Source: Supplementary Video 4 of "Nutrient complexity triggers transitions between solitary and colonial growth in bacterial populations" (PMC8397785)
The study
The authors grow the aquatic bacterium Caulobacter crescentus in microfluidic chambers fed with either the polysaccharide xylan or its monosaccharide xylose, and follow the growth, position and movement of single cells by time-lapse microscopy.

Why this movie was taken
It belongs to a comparison of the wild-type strain CB15 with strain NA1000, which lacks the adhesive holdfast used to attach to surfaces. Here NA1000 cells are in one representative chamber with xylan as the sole carbon source (label "NA1000-Xylan"); a companion movie shows NA1000 on xylose. Cells carry a constitutive fluorescent protein, according to the methods mKate2 for this strain, shown in magenta; it marks the cells and is not a reporter of nutrient state. Chambers are 60 × 60 × 0.56 µm, so cells grow as a monolayer, and medium enters by diffusion at 30 °C. Single panel, one image every 8 min; the printed clock runs from 0 h to 17 h. Scale bar 5 µm.

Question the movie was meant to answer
How do the number, arrangement, growth and shape of NA1000 cells on xylan behave over time?

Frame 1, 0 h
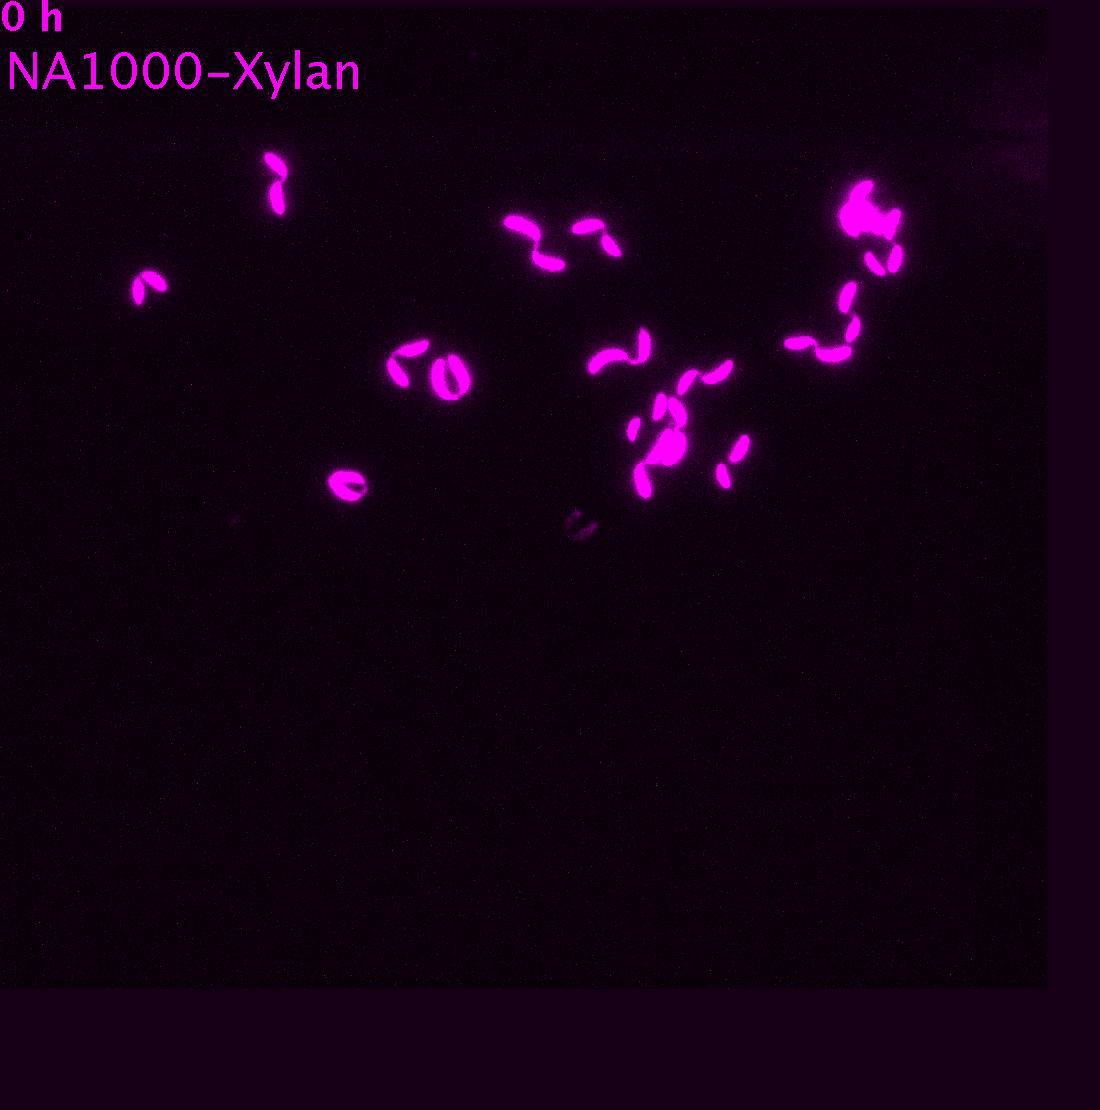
Caulobacter crescentus lives on dissolved plant matter and normally divides asymmetrically, producing a motile swarmer and a stalked cell. Xylan is too large to import, so from other work cells must first cut it with extracellular or surface-bound xylanases, then take up the released xylose and short oligomers. Some of these products can diffuse away and feed neighbours, so crowding could help through sharing or hurt through competition. NA1000 lacks the holdfast, the polar adhesive that anchors wild-type CB15, so the movie asks how cells grow and arrange themselves on a polymer without that glue. Constitutive mKate2 marks the cells and says nothing about their feeding.

At the start, roughly forty cells occupy one half of the chamber, leaving the rest empty. Most are short, gently curved rods in pairs, some hinged or joined by a thin neck, others folded side by side. These are probably sisters late in division or not yet separated, which suggests recent growth, though a single frame cannot show whether they are growing now. Two compact clumps already exist, so some cells touch without a holdfast; incomplete separation or confinement could explain this. One pair is very faint, perhaps having lost its cytoplasmic mKate2 through damage or lysis.

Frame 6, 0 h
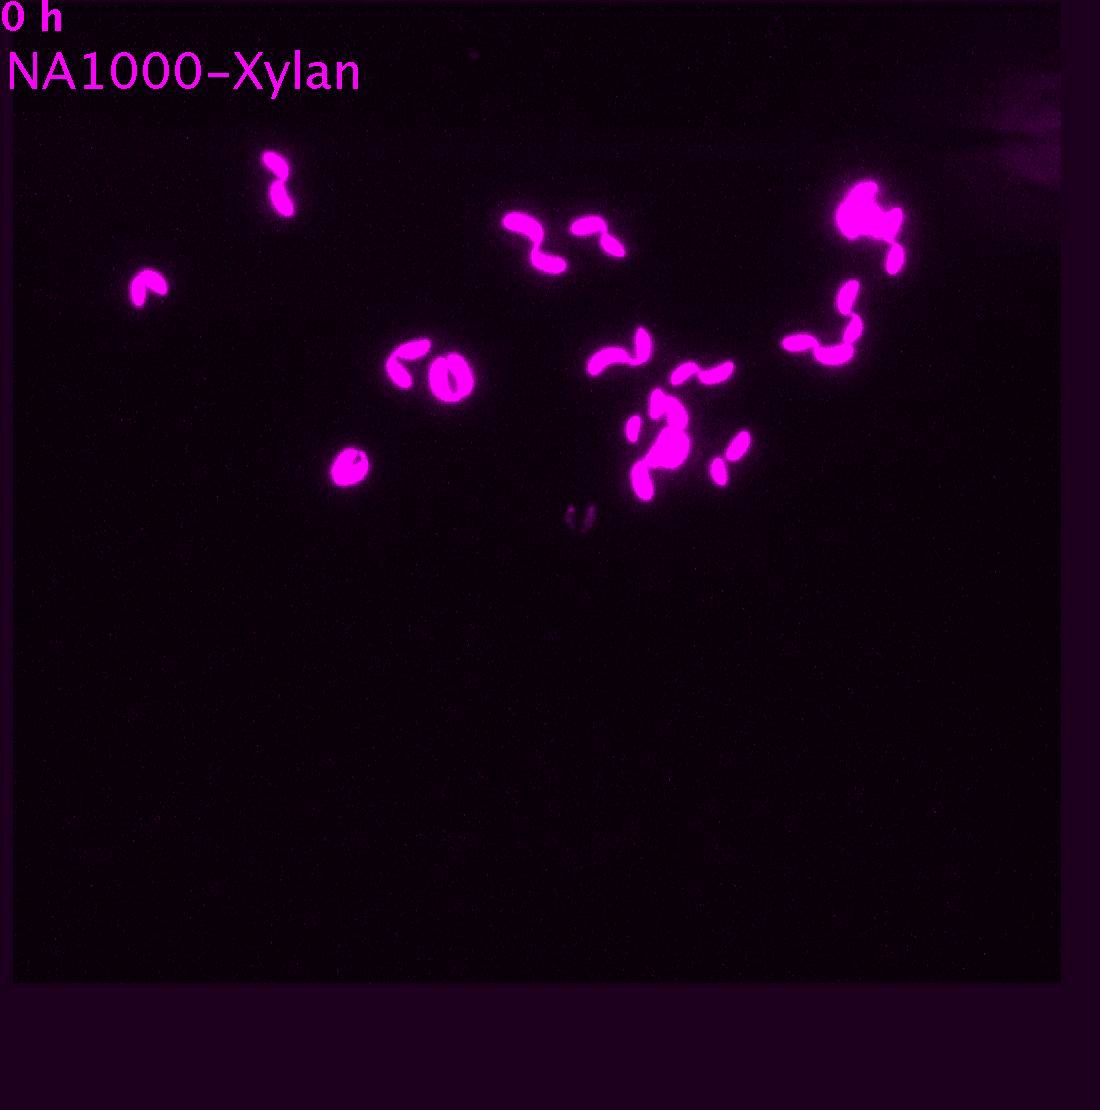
The NA1000 population neither spreads nor clearly multiplies over these roughly 40 minutes. Nearly every pair keeps its place and its partner, and no unambiguous new division appears. Some cells look a little longer, but all outlines thicken together as the mKate2 signal brightens, so focus or exposure could explain much of the apparent growth. Slow growth would fit a polymer diet, where enzymes must release sugar before uptake, though it could also be lag after loading.

Staying put without holdfast suggests that the shallow chamber, barely taller than a cell is wide, holds the bacteria by confinement. That hold is incomplete: one cell beside the upper clump disappears within a single 8-minute step, either swimming off as a swarmer or being absorbed into the clump. A folded pair also turns, shifts and closes up, while the sisters stay together.

The faint pair only pivots and stays dim, consistent with lost cytoplasm.

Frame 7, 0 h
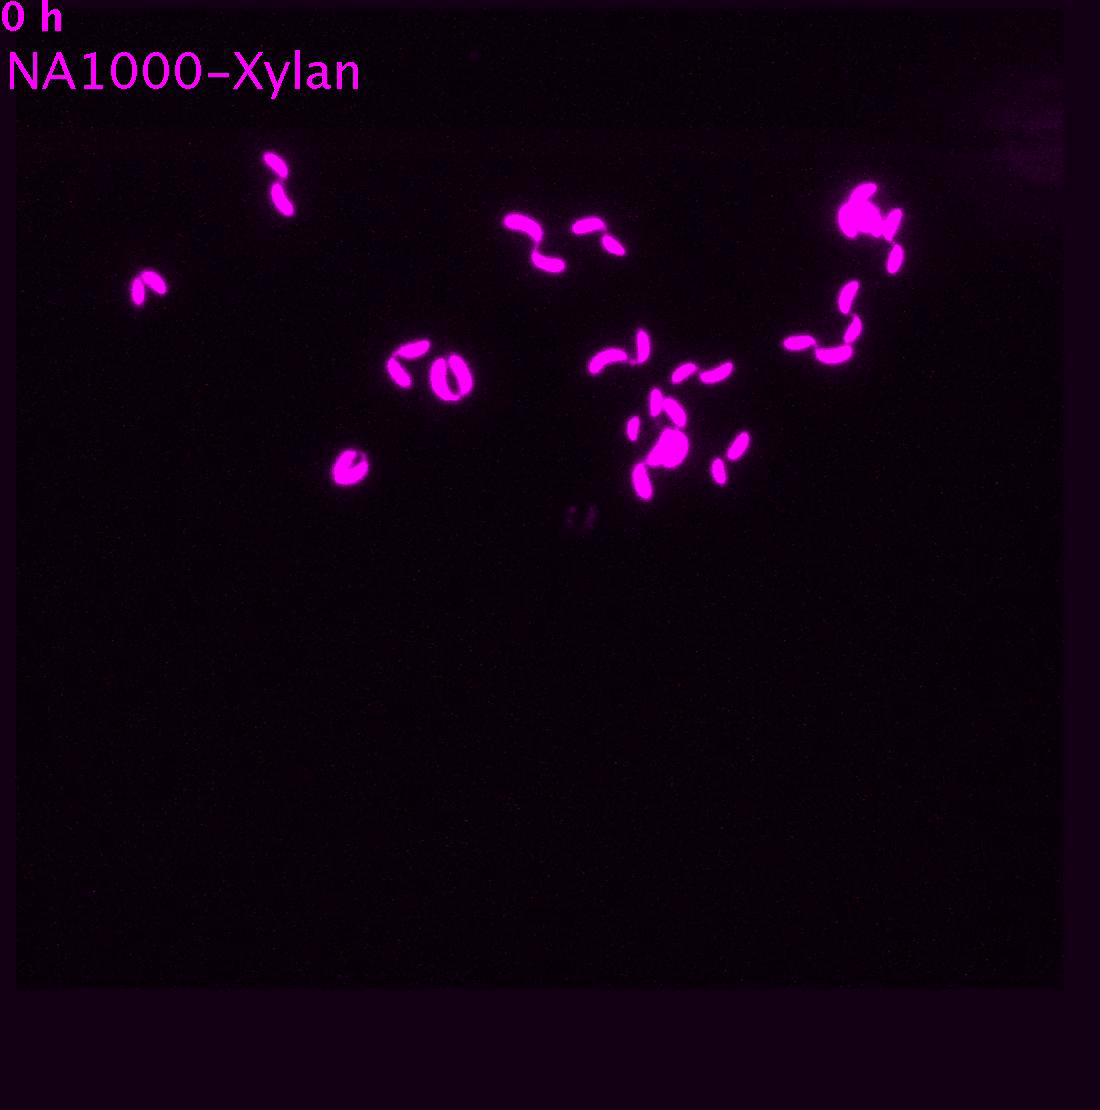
The NA1000 cells hold their positions and partners over this short interval, with no clear new division, departure or growth. All outlines thin together as the mKate2 signal weakens, even in the faint pair, so focus or exposure is the likely cause. Real shrinkage would not be expected to strike every cell at once. This reversal strengthens the earlier suspicion that much of the apparent thickening was not growth.

With less glare, the sisters are easier to tell apart. Several pairs show a dark gap where they seemed continuous, while others keep a thin bridge, probably a late division neck. The gaps could suggest separation, but their appearance together with the dimming means that new cytokinesis cannot be claimed. The sisters remain beside each other even where a gap shows, which fits confinement, or an unlabelled link at the poles, holding them without a holdfast. The two clumps also persist, still too dense to count their cells.

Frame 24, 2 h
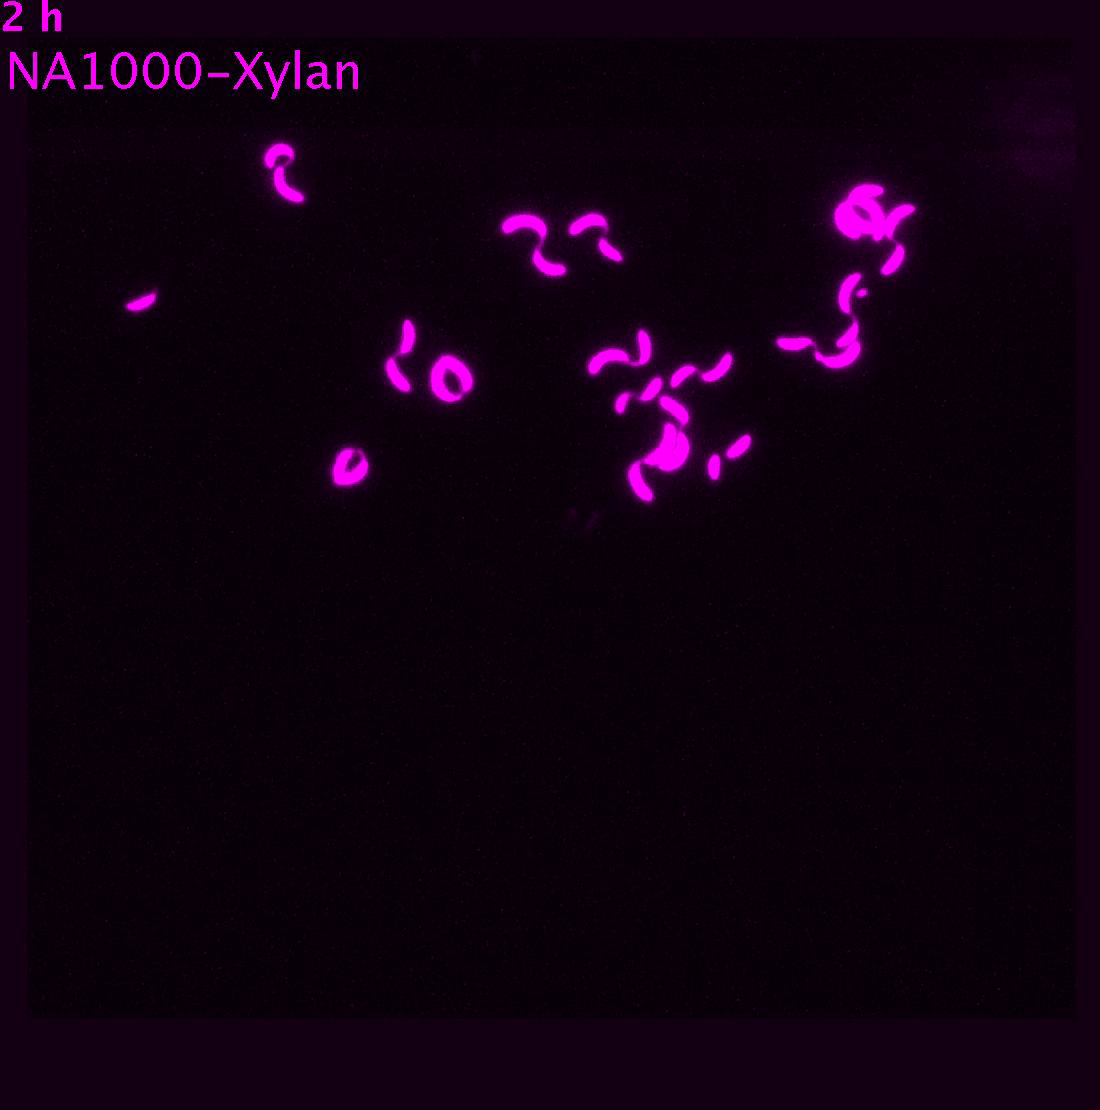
The NA1000 cells are now growing slowly on xylan. Many have become longer and more strongly bent, even though their outlines look thinner, so added glare cannot explain the change as it could earlier. As a crescent-shaped cell elongates, its curve becomes more obvious, most clearly in the upper sister of the outermost pair, which now forms a hook. Curvature in Caulobacter depends on the filament protein crescentin. Growth is modest and well short of a doubling, which fits a diet that must be cut before uptake, although lingering lag is also possible.

Sisters stay together but pivot at their contact: one beside the ring-shaped pair swings outward within a single image, shortly after the clock reaches 2 h. Late in the interval, the isolated pair loses one member while its sister stays, probably a swarmer swimming off once freed. With no clear new division elsewhere, growth has not yet become a larger population. A tiny labelled body beside the chain could be a minicell or a fragment.

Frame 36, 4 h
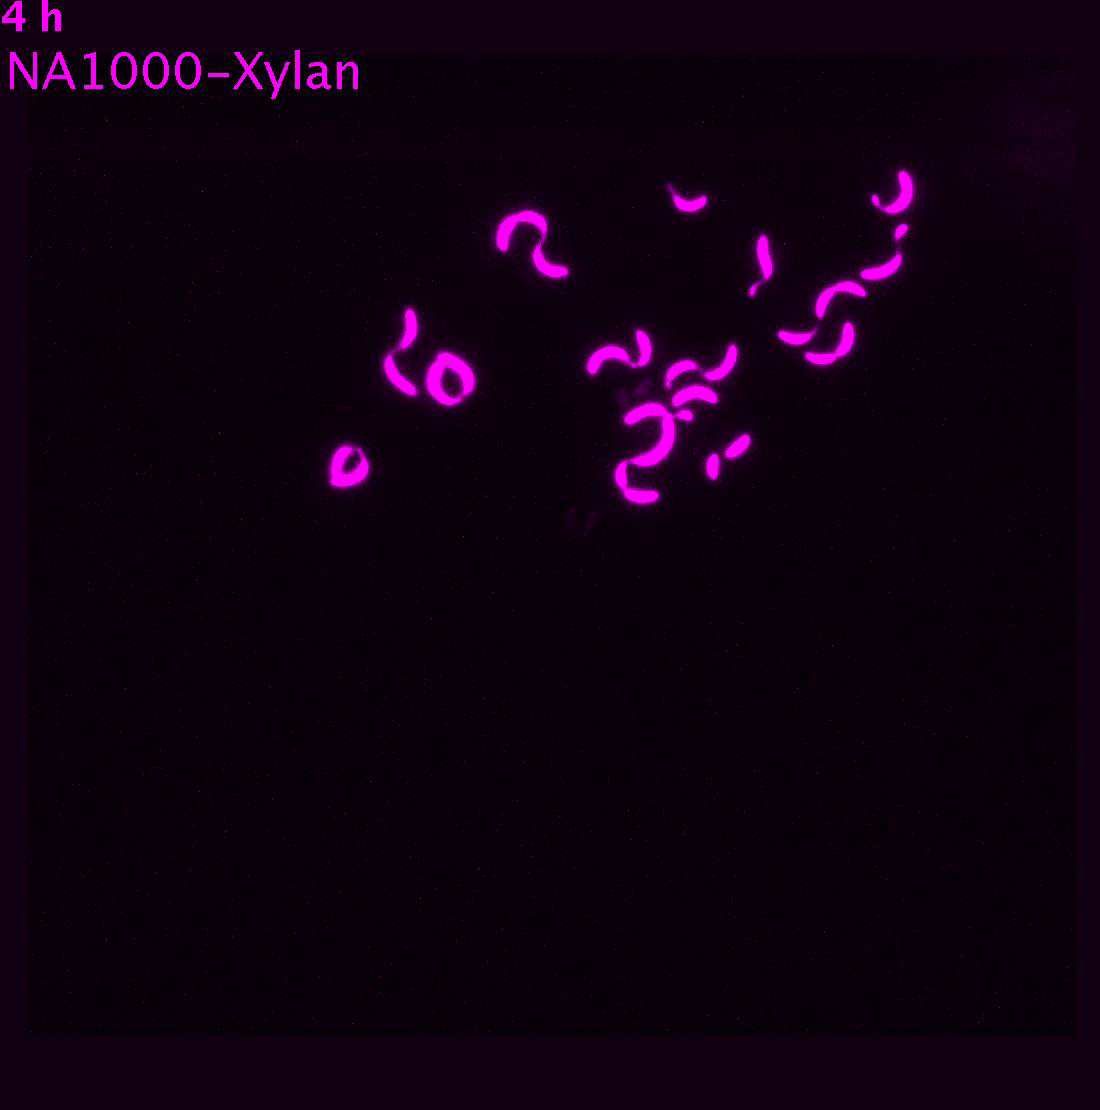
The NA1000 population now shrinks although its remaining cells grow, because cells leave faster than division replaces them. The outermost pair and the nearby lone cell vanish early, one sister of a central pair follows, and the upper clump thins in steps until, late on, it abruptly empties to a single hooked cell. Those cells probably swam or drifted out. The abandoned sister of the central pair shows such movement directly: it leaves its place, then turns and shifts back and forth between images, which favours swimming over steady flow. The lower clump unfolds too, so confinement held these cells more weakly than I suggested, and without a holdfast contact is easily undone.

Death adds to the loss: a small pair beside the lower clump dims in place to faint ghosts early in the interval. Both sisters fading together suggests lysis while they still shared a cytoplasm, supporting that reading of the first faint pair.

Growth is uneven. Several curved cells lengthen and arch further, while the two short cells beside the lower clump barely change, perhaps starved or damaged. The tiny bodies, one apparently tethered to a rod freed from the chain, may be minicells from misplaced division.

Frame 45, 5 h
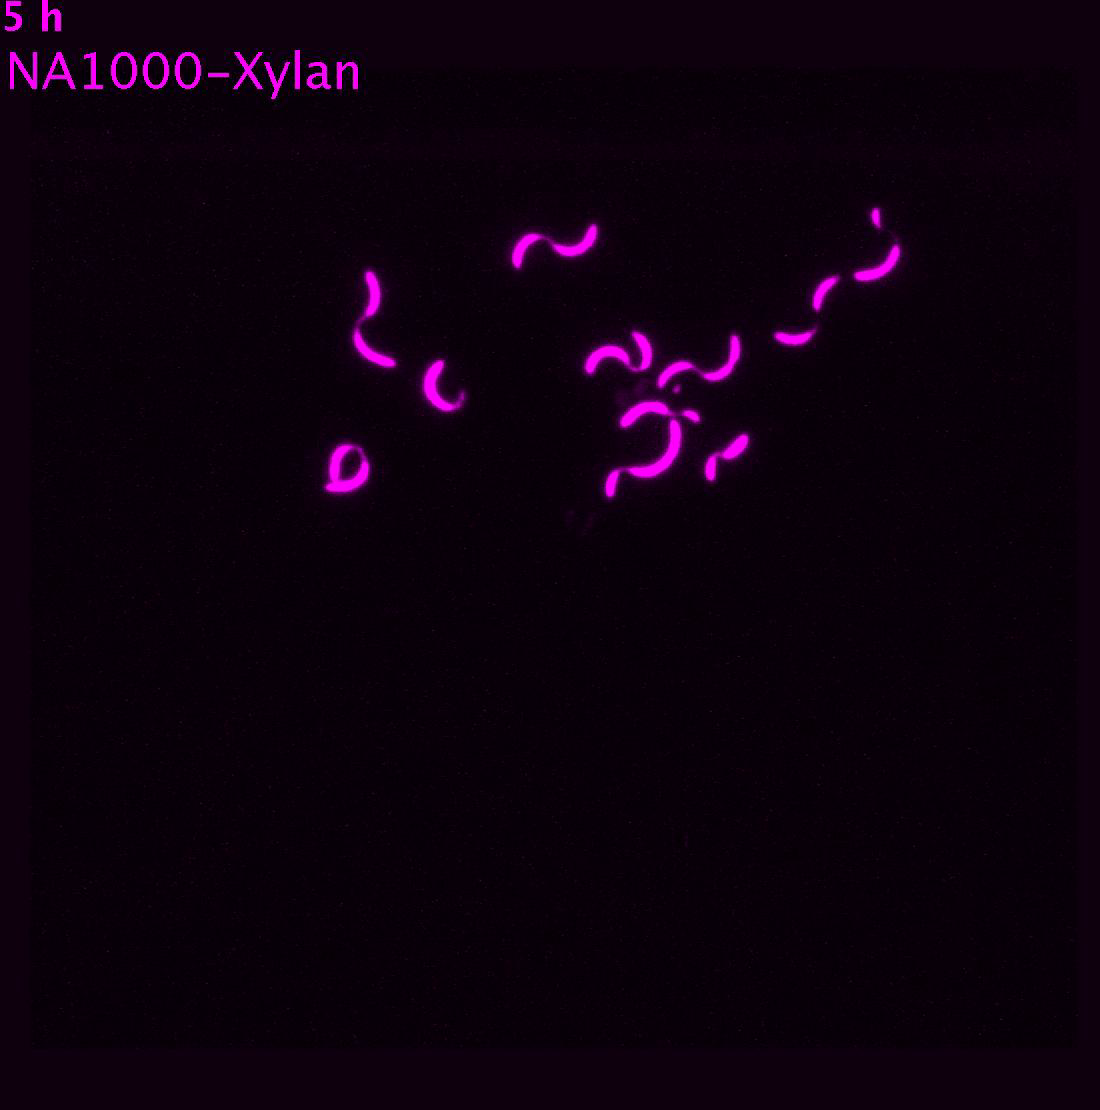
Division is now feeding dispersal: NA1000 cells keep dividing on xylan, but daughters often leave, so the population falls further. In the uppermost pair, a gap opens across the folded sister; about half an hour later that sister is shorter and a separate arc lies just beyond it, then the arc is gone one image later, probably the daughter caught between division and departure. In the chain, an arched cell bends sharply at its middle and, within about 16 minutes, only half its length remains. At the free end of the lower clump, a bent cell or pair likewise loses its outer part early on. These freed cells probably swim off, though passive drift is possible.

Cells already separate also go: a hooked chain neighbour early, then the outermost hooked cell, the lone tapered cell and finally the rod with its tethered body. One rod leaves the clump as a similar cell appears briefly beside the chain, suggesting stepwise movement. The ring-shaped pair opens to a crescent as one member apparently leaves.

Remaining pairs mostly stay joined, some by thin necks, so unfinished division may hold together what holdfast cannot. Export of daughters would also limit sharing of released sugars.

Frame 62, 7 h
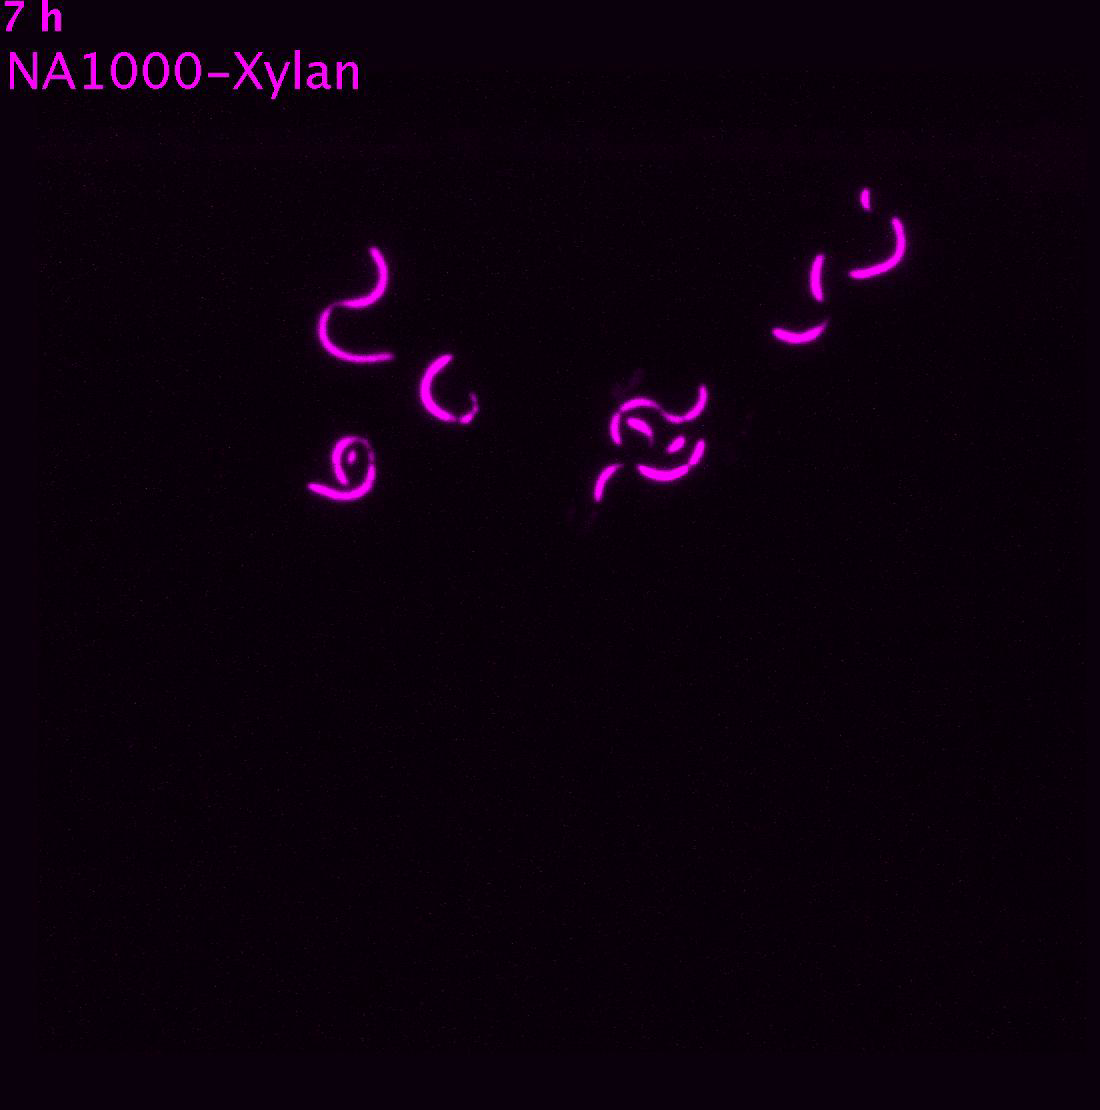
The NA1000 cells keep growing and dividing on xylan, but departure still offsets their reproduction. Both sisters in the left-hand S-shaped pair lengthen substantially while staying joined, and the outer chain cell extends into a broad hook. In the lower clump, long arcs split into shorter cells, most clearly early in the interval, when its large arc breaks up and neighbours reshuffle. The chain's middle cell also constricts late on and loses its outer part within about 16 minutes.

Freed cells then move in steps. A rod appears outside the clump, and a similar one later sits beside the uppermost pair, one sister of which is constricting. Soon the whole group has gone without leaving ghosts, and the folded central pair follows. Swimming or drift therefore fits better than lysis.

Death also continues: the two short, non-growing cells beside the clump collapse early to faint ghosts in place, one 8 minutes after the other. Each therefore probably failed as a separate cell, and damage fits better than slow feeding.

The outlying folded pair opens into a spiral, enclosing a tiny body that may be a minicell. The crescent's thin tip also pinches into small pieces, suggesting misplaced division.

